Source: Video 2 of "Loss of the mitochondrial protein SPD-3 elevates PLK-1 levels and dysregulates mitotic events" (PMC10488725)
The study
The authors film the first division of one-cell worm embryos carrying spd-3(oj35), a temperature-sensitive, maternal-effect point mutation in the gene for SPD-3, and compare it with wild type (WT) to learn what this protein does in mitosis.

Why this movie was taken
It is part of the basic description of mitosis in the mutant. Left panel: WT embryo. Right panel: spd-3(oj35) embryo. Both express GFP::β-tubulin (green, microtubules), mCherry::γ-tubulin (red, centrosomes) and mCherry::histone H2B (red, chromosomes). The two red markers share one colour; red and green overlap looks yellow. Live confocal imaging, 17 z-planes 1.0 µm apart, every 15 s; how the planes are combined for display is not stated. Each panel has its own printed clock, apparently min:s, starting at 00:00; what event is time zero is not stated, and the two clocks need not agree. Scale bar 10 µm.

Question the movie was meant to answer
How do the spindle and the chromosomes behave over time during the first mitosis in the mutant embryo, compared with wild type?

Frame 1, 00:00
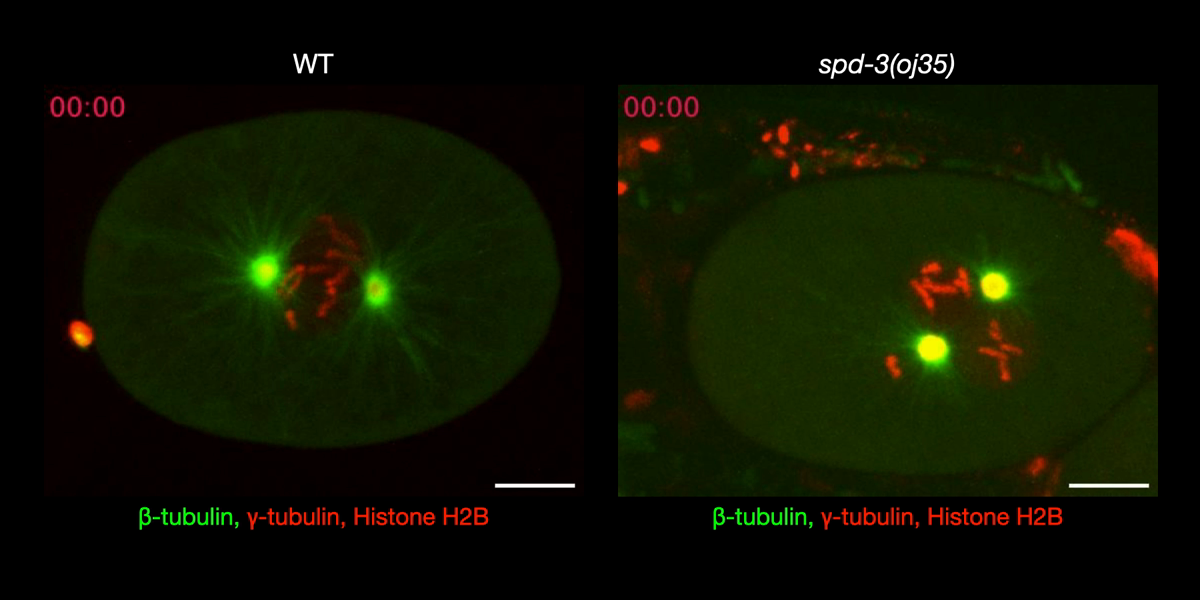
The system is the one-cell C. elegans embryo entering its first mitosis. Normally the pronuclei meet toward the posterior, then center and rotate with their two centrosomes onto the long axis, and their envelopes open near the centrosomes and between the pronuclei so that microtubules can capture and mix the parental chromosomes (PMC7544505). The movie asks which of these steps need SPD-3. Another spd-3 allele, me85, lowers oxygen consumption (PMC3649994), so a weak ATP supply to motors such as dynein is one possible link, but no marker here reports it.

The wild-type embryo is in late prophase or early prometaphase: its condensed chromosomes, not yet aligned, lie in a nuclear haze between centrosomes near the long axis, with asters reaching far into the cytoplasm. The polar body beside one end probably marks the anterior.

The mutant has also condensed its chromosomes. They form two groups, each still in its own haze, so they are probably the two pronuclei, and they flank a centrosome axis tilted about 45°. The complex sits toward the posterior, suggesting incomplete centration and rotation. One chromosome-sized piece already lies outside both hazes, beyond the anterior centrosome. The mutant's centrosomes hold abundant γ-tubulin, yet its visible asters look short. This embryo appears to lie among maternal tissue and a neighbouring embryo, probably inside the mother, so its aster brightness cannot be compared directly with the wild type's.

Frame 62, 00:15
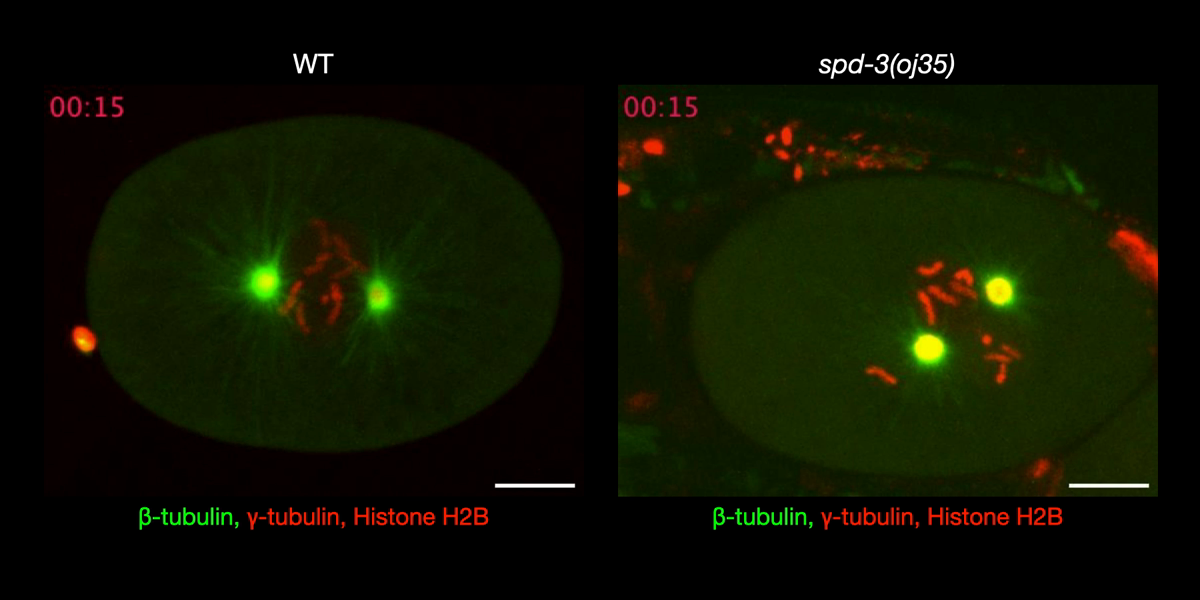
The pronuclear envelopes are opening in both embryos before the chromosomes have aligned. In wild type, the chromosomes remain scattered between the poles in a slightly fainter nuclear haze, with no plate yet. The centrosomes stay about 14 µm apart while their axis tilts slightly closer to the embryo's long axis, a shift small enough to be rocking rather than completed rotation.

In the mutant, the haze around the posterior group has roughly halved while the anterior group keeps its haze, so the two pronuclei probably become permeable slightly out of step. Separate rods are now resolved within both groups, which still flank the centrosome axis. The outlying chromatin now looks like one condensed rod, with about the same histone signal as a single chromosome in the main groups, so it is probably a stray chromosome rather than a larger fragment of a nucleus. It lies about 7 µm beyond its centrosome, slightly farther than before, so it is not being drawn between the poles yet. The centrosomes remain oblique, roughly 12 µm apart, with short visible asters.

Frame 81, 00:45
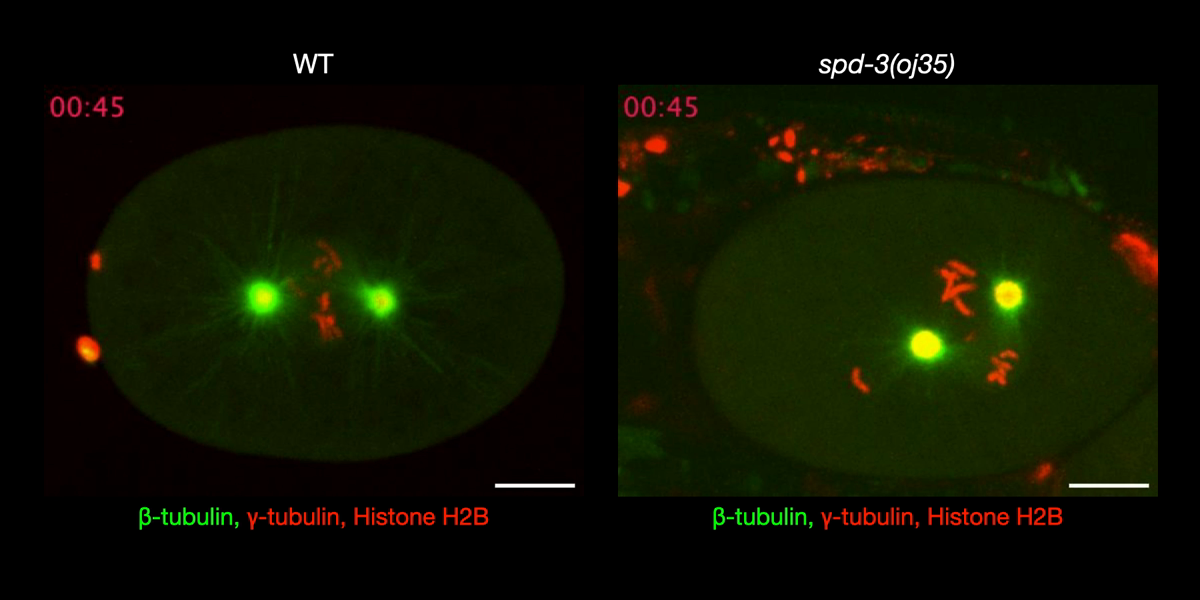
The wild-type embryo is now in prometaphase, with its chromosomes congressing. Chromosomes scattered across the nuclear area at 00:15 have gathered over 30 s into a narrow band midway between the poles, while at least one faint piece still trails near the anterior centrosome. The nuclear haze has faded and some tubulin now fills that area, consistent with envelope permeabilisation that lets microtubules reach kinetochores. The poles stay about 14-15 µm apart, nearly on the long axis. A second chromatin spot at the anterior, probably the other polar body coming into focus, supports the earlier orientation.

The mutant's nuclear haze has faded over the same 30 s, the anterior pronucleus after the posterior one. Both embryos therefore open their nuclei at nearly the same clock time, so later differences are not simply a clock offset. Its two groups have tightened near the spindle equator, so some congression probably works, but they remain apart on either side of the axis. A faint piece of chromatin lies between them. The poles are about 12 µm apart and less oblique, near 31°, with asters still short. The outlying rod has moved from roughly 7 to 10 µm from its nearest centrosome. It shows no sign of poleward movement; aster pushing or cytoplasmic flow could carry it.

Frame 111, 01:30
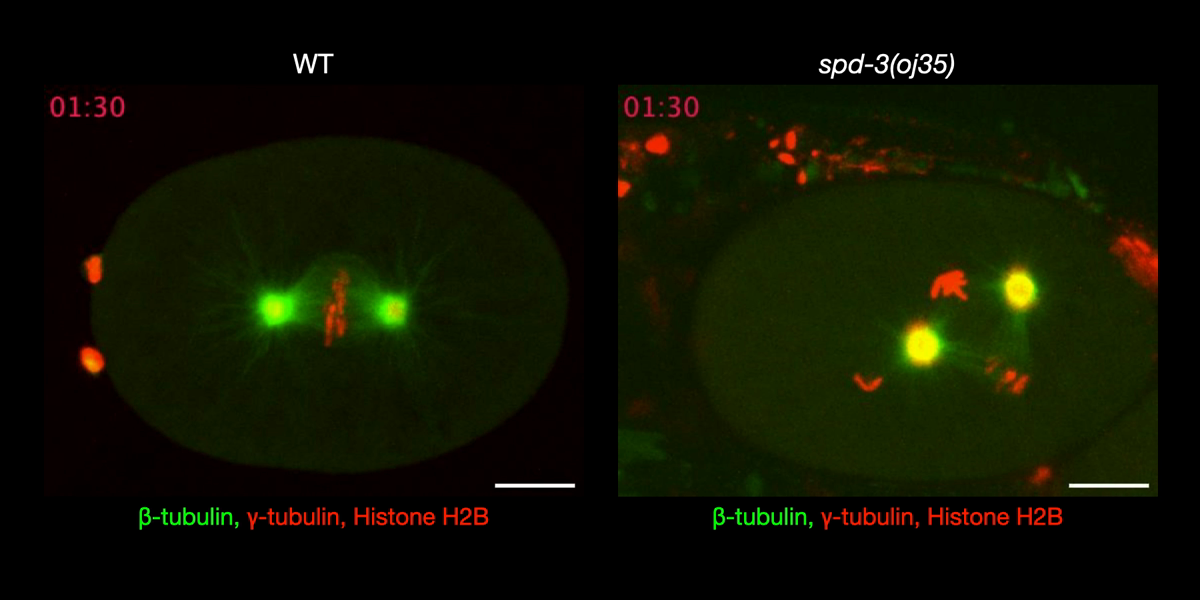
The wild-type embryo has reached metaphase or is very close to it. Its spindle tubulin brightens by 01:00, while chromosomes still trail toward the anterior pole and off-axis. They line up by 01:15 and form a narrow, upright plate by 01:30. The poles stay about 14-15 µm apart, so alignment comes from chromosome movement within a stable spindle, probably as holocentric kinetochores gain attachments to both poles. The slight doubling of the plate is probably offset chromosomes, since the two lines are not separating.

The mutant does not unite its two chromosome groups. Each compacts roughly equidistant from the poles, but the groups stay on opposite sides of the axis. Tubulin fibers now run from both centrosomes to the more posterior group, so microtubule capture is at least partly working; probably each parental set is being organized on its own side. The poles move from about 12 to 14 µm apart while remaining about 30° oblique. The outlying rod stays about 10 µm from its nearest centrosome until 01:15, then lies nearer 9 µm at 01:30, so its outward drift has stopped.

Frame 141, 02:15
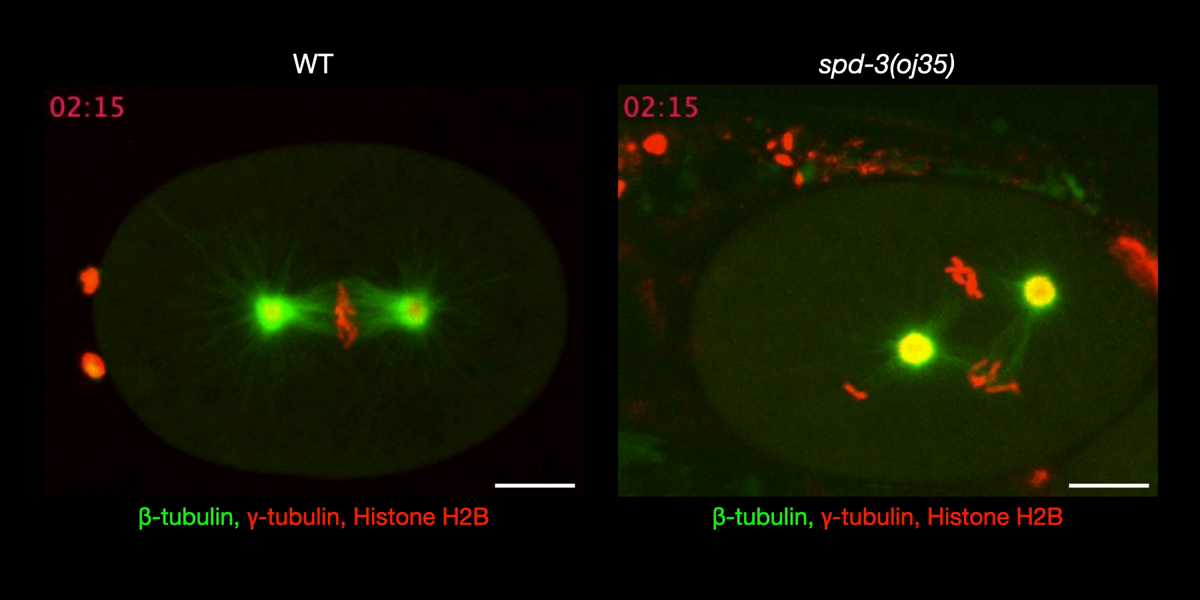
The wild-type embryo holds a metaphase plate while its spindle lengthens and shifts posteriorly. Its chromosomes pack into one band by 02:15, with no separating sets, so anaphase has not visibly begun. The poles move from about 15 to 18 µm apart, mostly through posterior-pole movement, and denser fibers connect them to the plate. In other studies, stronger cortical dynein pulling at the posterior drives this displacement; here that remains an inference.

The mutant's poles also separate, from about 14 to 17.5 µm, mainly by movement of the posterior pole, the one farther from the outlying rod, so the force that spreads them still works. Its chromosomes do not merge. Fibers from both poles now reach toward both groups, bowing around an empty middle, which suggests two parallel half-filled spindles sharing the same poles. Rods in each group keep rearranging without forming a common plate. The axis remains about 25° oblique. The outlying rod stays about 9 µm from its nearest centrosome, and a thin tubulin fiber now runs from that pole toward it. The rod has therefore probably met microtubules from one pole only, which could hold it behind the spindle instead of bringing it to the equator.

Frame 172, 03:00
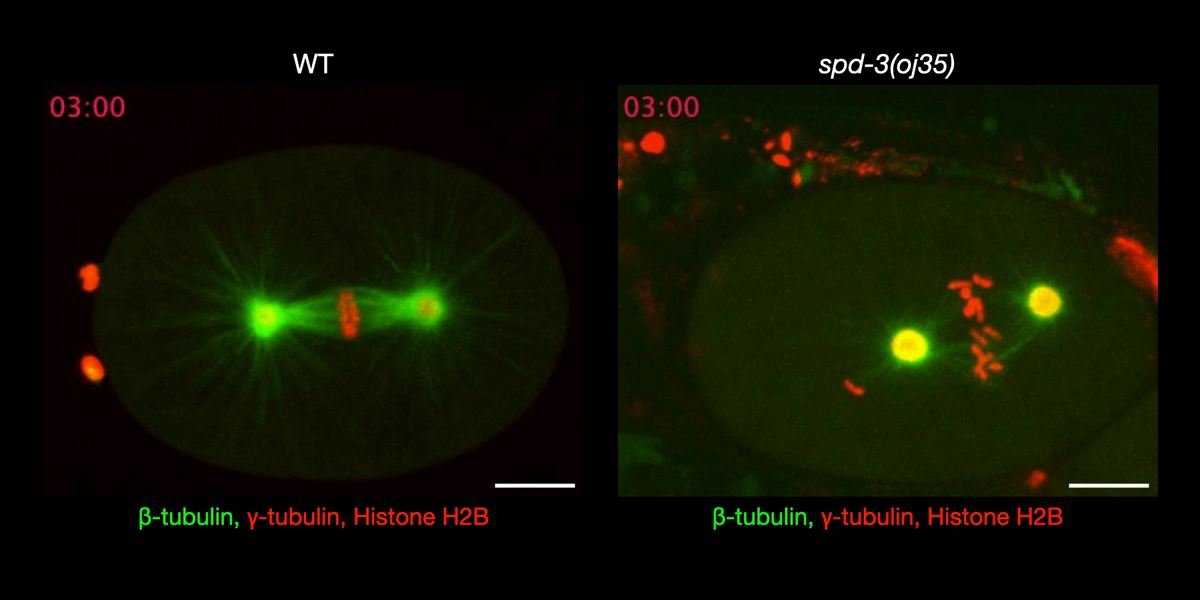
The mutant's two chromosome groups are now converging across the spindle axis. The gap between them closes, slowly at first and fastest after 02:30, from roughly 7-8 µm to about 1 µm, as rods from both sides enter the formerly empty middle. Kinetochore attachments to both poles could pull the sets inward as the spindle lengthens, although sliding between the two microtubule bundles is also possible. The rods still point in different directions, so they form a loose column about 13 µm long rather than a plate. About five or six rods can be made out in each half, so the outlying rod could be one of the normal twelve chromosomes rather than an extra one. The poles separate slightly, to about 18 µm, and the axis flattens to about 18°, indicating late alignment. The outlying rod remains about 9 µm from its nearest centrosome, with a tubulin fiber still pointing from that pole toward it.

The wild-type spindle lengthens from about 18 to 20.5 µm, with both poles moving outward and astral fibers becoming longer. Its plate becomes shorter and thicker, perhaps near anaphase onset, but no separated sister sets are visible.

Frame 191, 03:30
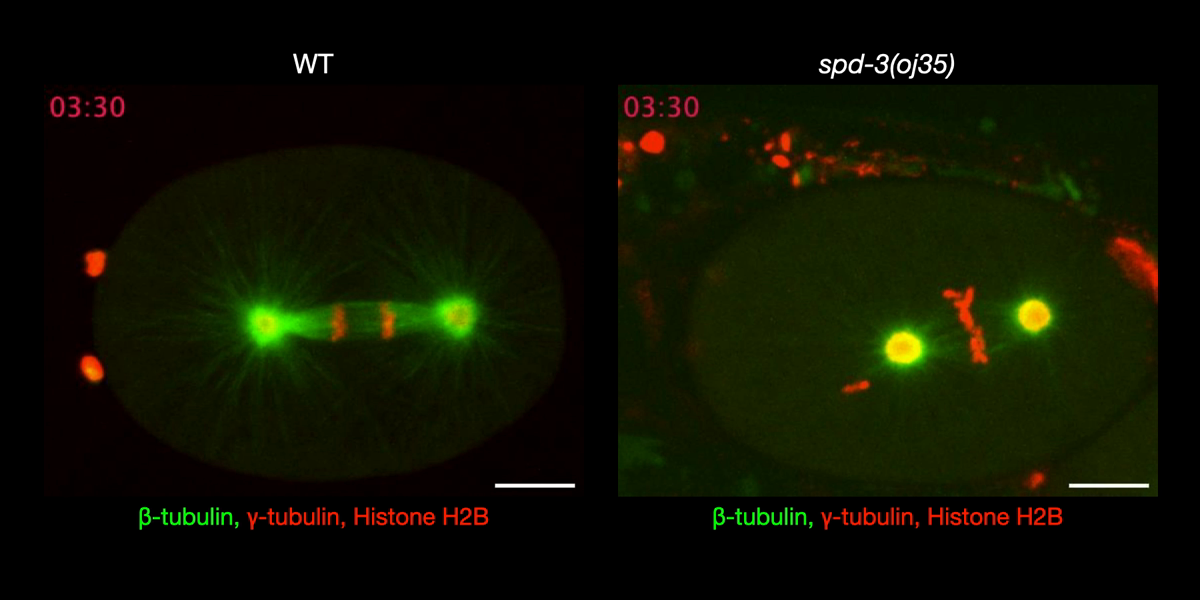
The wild-type embryo enters anaphase, while the mutant is still building a metaphase plate. Cohesion between sister chromatids has evidently been lost, presumably by separase, because two parallel chromosome sets are about 4 µm apart at 03:15 and 6 µm apart at 03:30. Each set gets roughly 1 µm closer to its pole at first, a small anaphase A of the kind recently described in these embryos (preprint, PMC12621997), then holds about 9 µm away while the poles spread from 20.5 to 24 µm. Spindle elongation therefore contributes most of the separation. The posterior pole does nearly all the moving and swings sideways and back, fitting the asymmetric cortical pulling known at this stage.

The mutant's chromosomes close the remaining gap by 03:15 and compact from a loose column about 13 µm long into a nearly continuous plate of about 10 µm, still forked at one end. No sister separation is visible. Its poles draw in slightly, to about 17 µm, possibly as attachments come under tension or the axis tilts out of plane. The axis flattens to about 14°. The outlying rod remains outside the spindle, with the fiber from its nearest centrosome still pointing toward it at 03:15. By 03:30 it has turned and moved about 1 µm closer to that pole.

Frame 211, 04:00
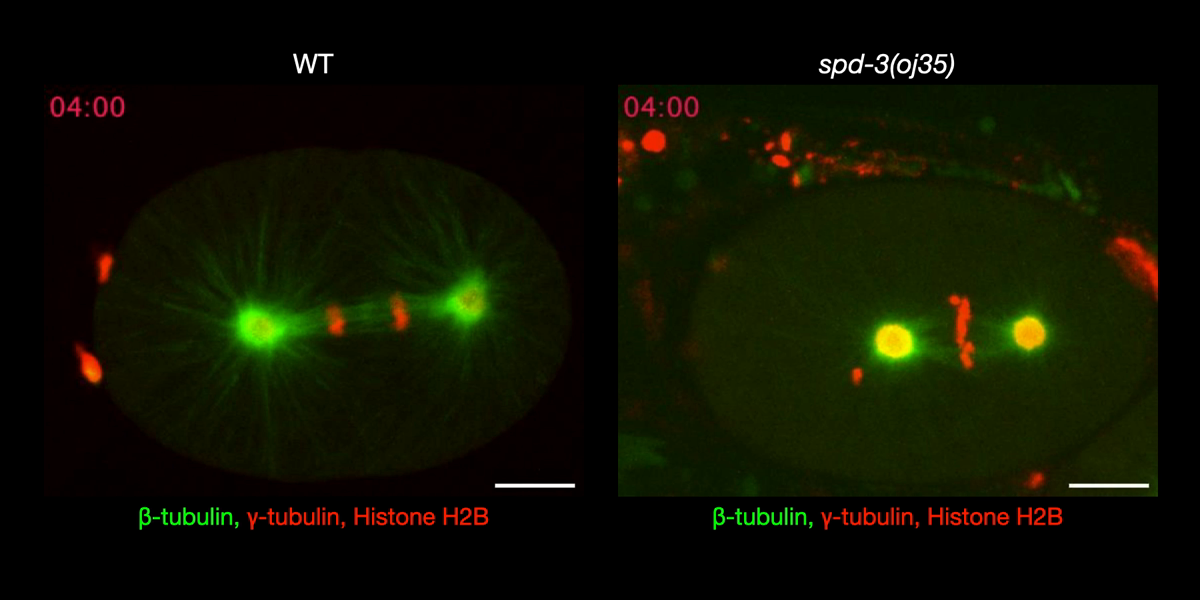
The wild-type embryo is in anaphase B: its poles spread from about 24 to 26 µm and its sister sets from 6 to 8 µm. Each set stays about 9 µm from its pole, so spindle elongation, rather than movement toward the poles, still separates them. The posterior pole swings about 3 µm to one side by 03:45, then about 5 µm back by 04:00, while the anterior pole barely shifts sideways. Such rocking is known to come from cortical dynein pulling opposite sides of the aster in turn, more strongly at the posterior.

The mutant remains unseparated, but its plate straightens and its fork largely folds in by 04:00. Its poles hold about 17 µm apart as the axis flattens from 14° to about 4°, so spindle alignment is delayed rather than lost. The outlying rod approaches its nearest centrosome, from about 8 to 5 µm, bending toward it, then backs off to 6 µm. Because a fiber already linked this pole with the rod's neighbourhood, a brief poleward pull through microtubules from that one pole is the likelier reading, though cytoplasmic drift is not excluded. The rod remains outside the spindle, and its shorter outline probably reflects an end-on view.

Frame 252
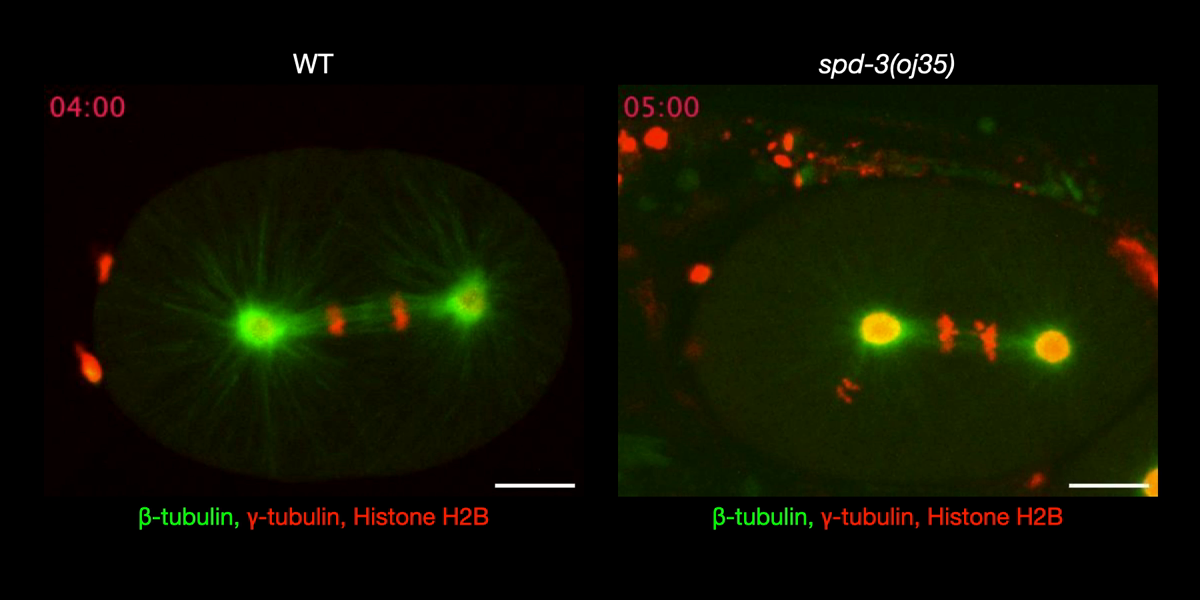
The mutant enters anaphase, so its delayed plate is still able to split. It remains one plate at 04:15, then sister sets lie about 2.5 µm apart at 04:30 and 5.5 µm at 05:00. Poles spread from about 17.5 to 22 µm while each set stays about 8 µm from its pole, so spindle elongation provides most of the separation. The posterior pole moves outward about 3 µm and the anterior pole little more than 1 µm, so the usual posterior bias of pulling seems preserved. The axis keeps turning by about 10°, reaching within a few degrees of the embryo's long axis by 04:30.

Segregation looks imperfect: chromatin lags between the sets at 04:45, and a thin link seems to persist at 05:00, possibly from faulty attachments or late-joining chromosomes.

The outlying rod opens at the same time: a compact spot at 04:15 becomes lobed by 04:45 and two roughly parallel strands by 05:00. This is what one chromosome whose sister chromatids have come apart would look like, suggesting that cohesion is lost even without attachment to both poles. It remains outside the spindle, about 9 µm from the nearest centrosome.

A bright chromatin body comes into view at the anterior edge from 04:15, beside a fainter one. They are probably the two polar bodies entering the imaged depth, and they confirm the anterior end. The wild-type panel is frozen at 04:00.

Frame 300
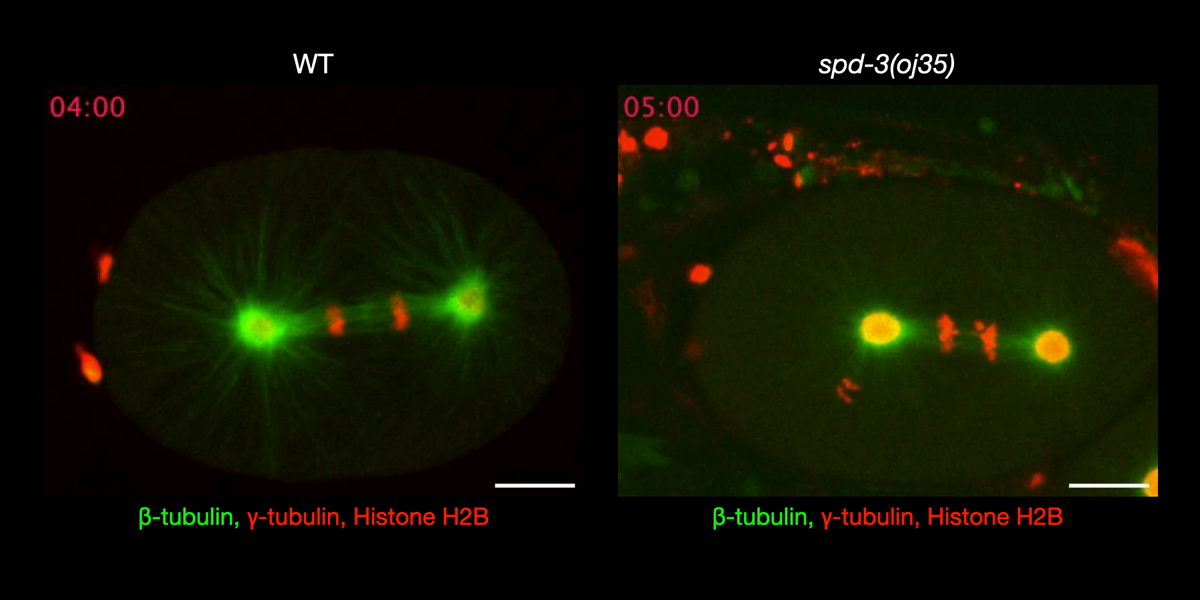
Neither embryo advances here: both clocks stay at 04:00 and 05:00 with every structure in place, so this is a held final image, not a pause in anaphase.

The last recorded state shows that the mutant can align its spindle, gather both chromosome groups and separate sisters, but it does so late and imperfectly. Its sets part about 75 s later than wild type by the printed clocks. Time zero is unstated, but nuclear haze faded at nearly the same clock time in both embryos, so most of that delay is probably real and falls between envelope opening and anaphase. It probably reflects the two groups' slow union across the axis, perhaps with a spindle checkpoint waiting for attachments, which no marker here tests.

The movie ends before showing whether the thin chromatin link resolves or which daughter receives the outlying chromosome. The mutant's centrosomes remain rich in γ-tubulin, while tubulin at the posterior one has dimmed by more than a third since the start, against about a fifth in the cytoplasm, so bleaching alone may not explain it. Sparse-looking asters do not establish poor microtubule growth: in the study's EBP-2 movie, a spd-3(oj35) embryo shows growing plus ends at least as numerous around its centrosomes as in wild type. Any connection to mitochondrial function remains untested here.

